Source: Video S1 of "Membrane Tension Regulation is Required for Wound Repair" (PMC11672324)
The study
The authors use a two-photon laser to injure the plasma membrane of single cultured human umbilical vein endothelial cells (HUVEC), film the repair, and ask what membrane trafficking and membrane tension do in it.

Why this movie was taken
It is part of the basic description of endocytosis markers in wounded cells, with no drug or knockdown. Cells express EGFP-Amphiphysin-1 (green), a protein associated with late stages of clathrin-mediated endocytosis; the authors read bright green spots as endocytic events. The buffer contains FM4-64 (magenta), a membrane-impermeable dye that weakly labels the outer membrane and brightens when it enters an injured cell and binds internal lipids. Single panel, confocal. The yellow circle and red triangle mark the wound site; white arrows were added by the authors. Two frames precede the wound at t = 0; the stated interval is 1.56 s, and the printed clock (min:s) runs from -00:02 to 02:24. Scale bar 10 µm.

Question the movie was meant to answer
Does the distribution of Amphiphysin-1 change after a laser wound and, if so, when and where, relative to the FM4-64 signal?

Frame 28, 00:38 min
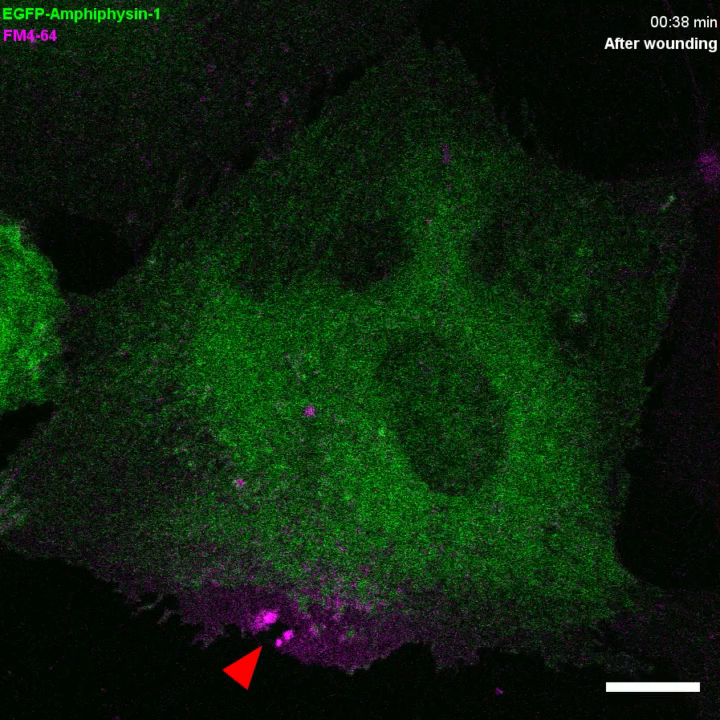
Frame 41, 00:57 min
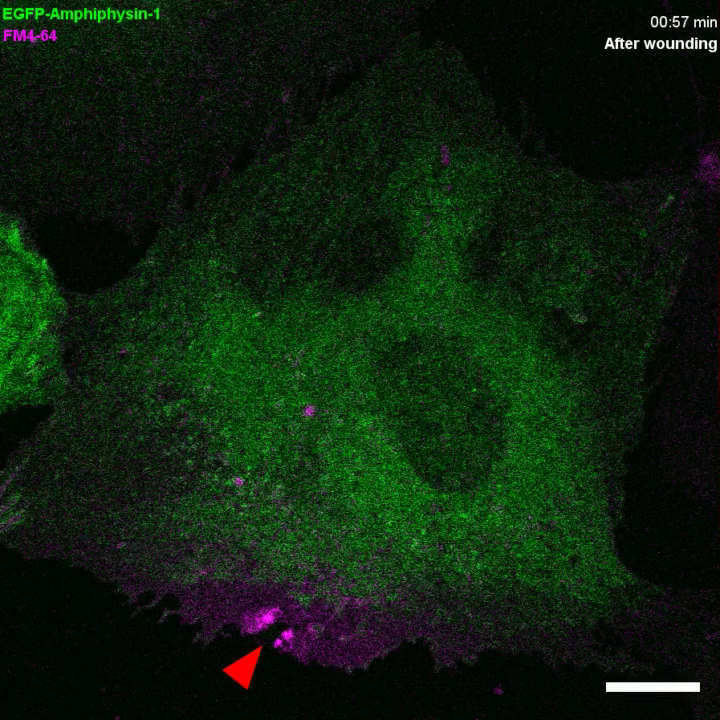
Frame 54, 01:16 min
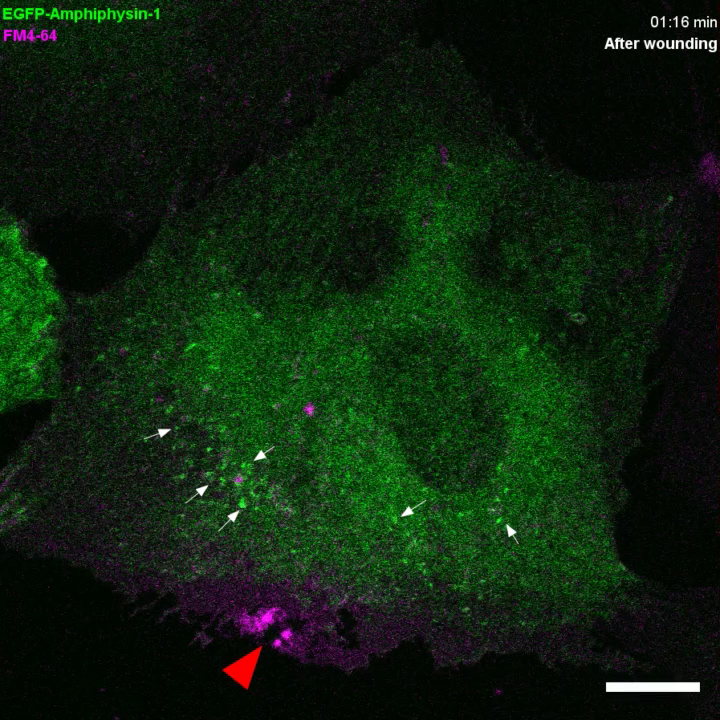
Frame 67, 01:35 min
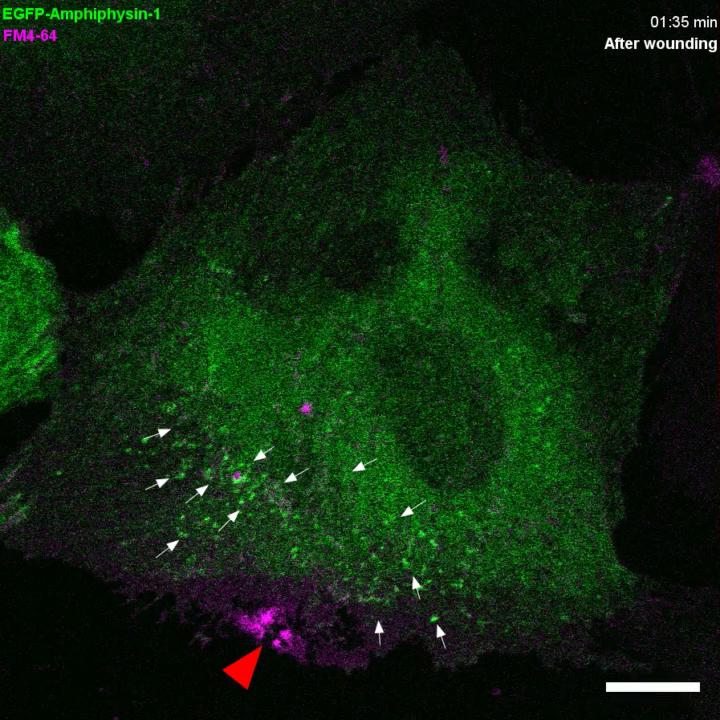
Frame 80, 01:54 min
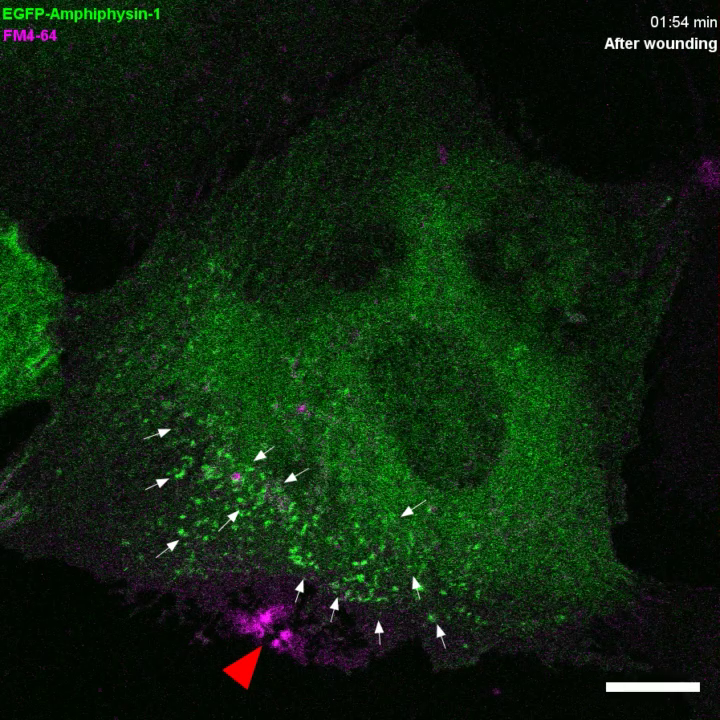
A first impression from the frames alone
Strong Amphiphysin-1 recruitment starts far from the hole and later fills in toward it. Seen: the first sparse puncta lie well inside the cell, the first strong cluster is about 17 µm from the wound, and the nearest strong sites are about 8 µm away at 01:54 and about 4 µm at 02:12. Faint edge sites appear by about 01:07, so this is a change in strength rather than a clean travelling front. A signal leaving the wound would be expected to act nearest first. Inference: conditions close to the hole, such as very high calcium, disrupted cortex or loss of the cytosolic pool, may block late endocytic assembly until they recover, while moderate calcium or slack membrane allows it farther in.

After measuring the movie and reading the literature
Endocytosis spots reach the wound edge last
After a laser punctures a blood-vessel cell, bright spots of endocytosis proteins became strong about 15-20 µm from the hole and filled in towards it later in 2 of the 3 cells we could read, an order the source paper already mentions and whose cause is untested.

The tests that would settle the cause (calcium, PIP2 or tension imaged with endocytosis in many cells) cannot be run on these movies, so the first reader's mechanism cannot be judged. What can be counted: strong endocytic spots far from the hole first and nearer later in 2 of 3 readable cells.

In the main movie the ring 16-20 µm from the wound reaches half its final level at frame 58, 12-16 µm at 72-73, 8-12 µm at 77 and 6-8 µm at 90. A fixed 2% threshold keeps that order (61, 66-67, 70-71, 95-96), wider masking of the authors' arrows does not change it, and raw crops show it.

Several measurements limit this. Single-punctum onset barely depends on distance (rho -0.08, p=0.33; -0.27 only for the brightest), so this is a change in strength and not a front. Beyond 20 µm spots are not earlier at a fixed threshold, and bootstrap intervals of neighbouring rings touch or overlap. Irregular green patches lie 4-8 µm from the wound from about frame 13-19, before the inner puncta. They partly match FM4-64 patches; I infer folds or trapped cytoplasm.

Video S2, with Dynamin-2, shows the order in pictures and half-rise times, though it breaks at a 2% threshold. Video S5, the only other readable Amphiphysin-1 cell, does not show it: spots appear nearly together over 6-20 µm, and a 1% threshold runs the other way. Video S3 could not be read.

Part of the reason may be simple. Within about 6 µm the soluble green signal is lost, so little can be recruited. The authors' control heatmaps put exocytosis mainly at 10-20 µm, and they report that endocytosis follows it. Neither explains the delay at 8-12 µm, where 91% of the green remains at frame 46. A local block that recovers is possible: focal injury suppresses endocytosis for minutes in myoblasts (PMC10667805). It is untested here.

The observation is in the source paper. The text describes a wave pattern, and the legend of Fig. S1C,D says puncta close to the wound form in the later stages of repair. The heatmap over 18-25 cells shows 10-20 µm stronger than 0-10 µm with similar start times, which argues against a general delay. Figures 2, S2, S5 and S6 were known to me only by text and captions. What is left as new is ring-by-ring timing in one cell and a modest question about the 8-12 µm zone.

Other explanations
1. Local inhibition near the hole by high calcium, damaged cortex or changed tension, released from outside in (first reader): about 25%. For: focal injury suppresses clathrin endocytosis for about 3 min in myoblasts (PMC10667805). Against: the source says calcium returns to rest on resealing, about 30 s, and that the late endocytosis is not driven by it, so an after-effect is needed; S5 does not show the order; circles 1 and 2 start at similar times in Fig. 1C. Untested.
2. Thin, dim or out-of-plane margin hides near puncta: about 15%. For: 4-8 µm starts at 36.8 against about 60 farther in, and 61% ends dark. Against: 8-12 µm is bright enough to show spots later. A z-stack is needed; not available.
3. No difference in onset, only brighter, merging clusters later near the wound: about 15%. For: single-punctum onset is nearly flat and a gradient appears only at high thresholds.
4. Arrows, drift or threshold artefact: unlikely for the strong gradient in the main movie (mask test; raw crops), but the 1% crossing at 8-12 µm is unstable.

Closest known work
Nearest: PMC11672324 (source, opened): same cells and markers; reports the wave pattern and late near-wound puncta. Left as new: only ring-by-ring timing and the delay at 8-12 µm where the soluble pool persists, in one cell.
PMC10667805 (opened by keyword): focal injury of myoblasts suppresses clathrin and caveolar endocytosis within 30 s, recovering by about 3 min. Same idea of suppression then recovery; different cells, no distance-resolved onset in passages read.
PMC10161044 (opened by keyword): same group; exocytosis of early endosomes in rings within 10 s, following the calcium wave. Same geometry, no endocytic delay.
PMC10176212 (not opened; abstract opening): wounds deplete phosphatidylinositols, then local PIP2 is generated, worm epidermis. A lead only.
Four searches gave no other paper on inward filling of endocytosis.

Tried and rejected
First detector had a threshold contaminated by overlay marks, 30 hits; replaced. Single-punctum onset against distance, against distance from the dark zone (rho -0.07 to -0.22), and partial for brightness (-0.09 to -0.23): weak or null except at high threshold. Loss of soluble GFP as the whole cause: fits 0-6 µm, fails at 8-12 µm. Mask widened from 4 to 10 px: strong gradient unchanged, 1% crossing at 8-12 µm unstable. S3 ring values rejected.

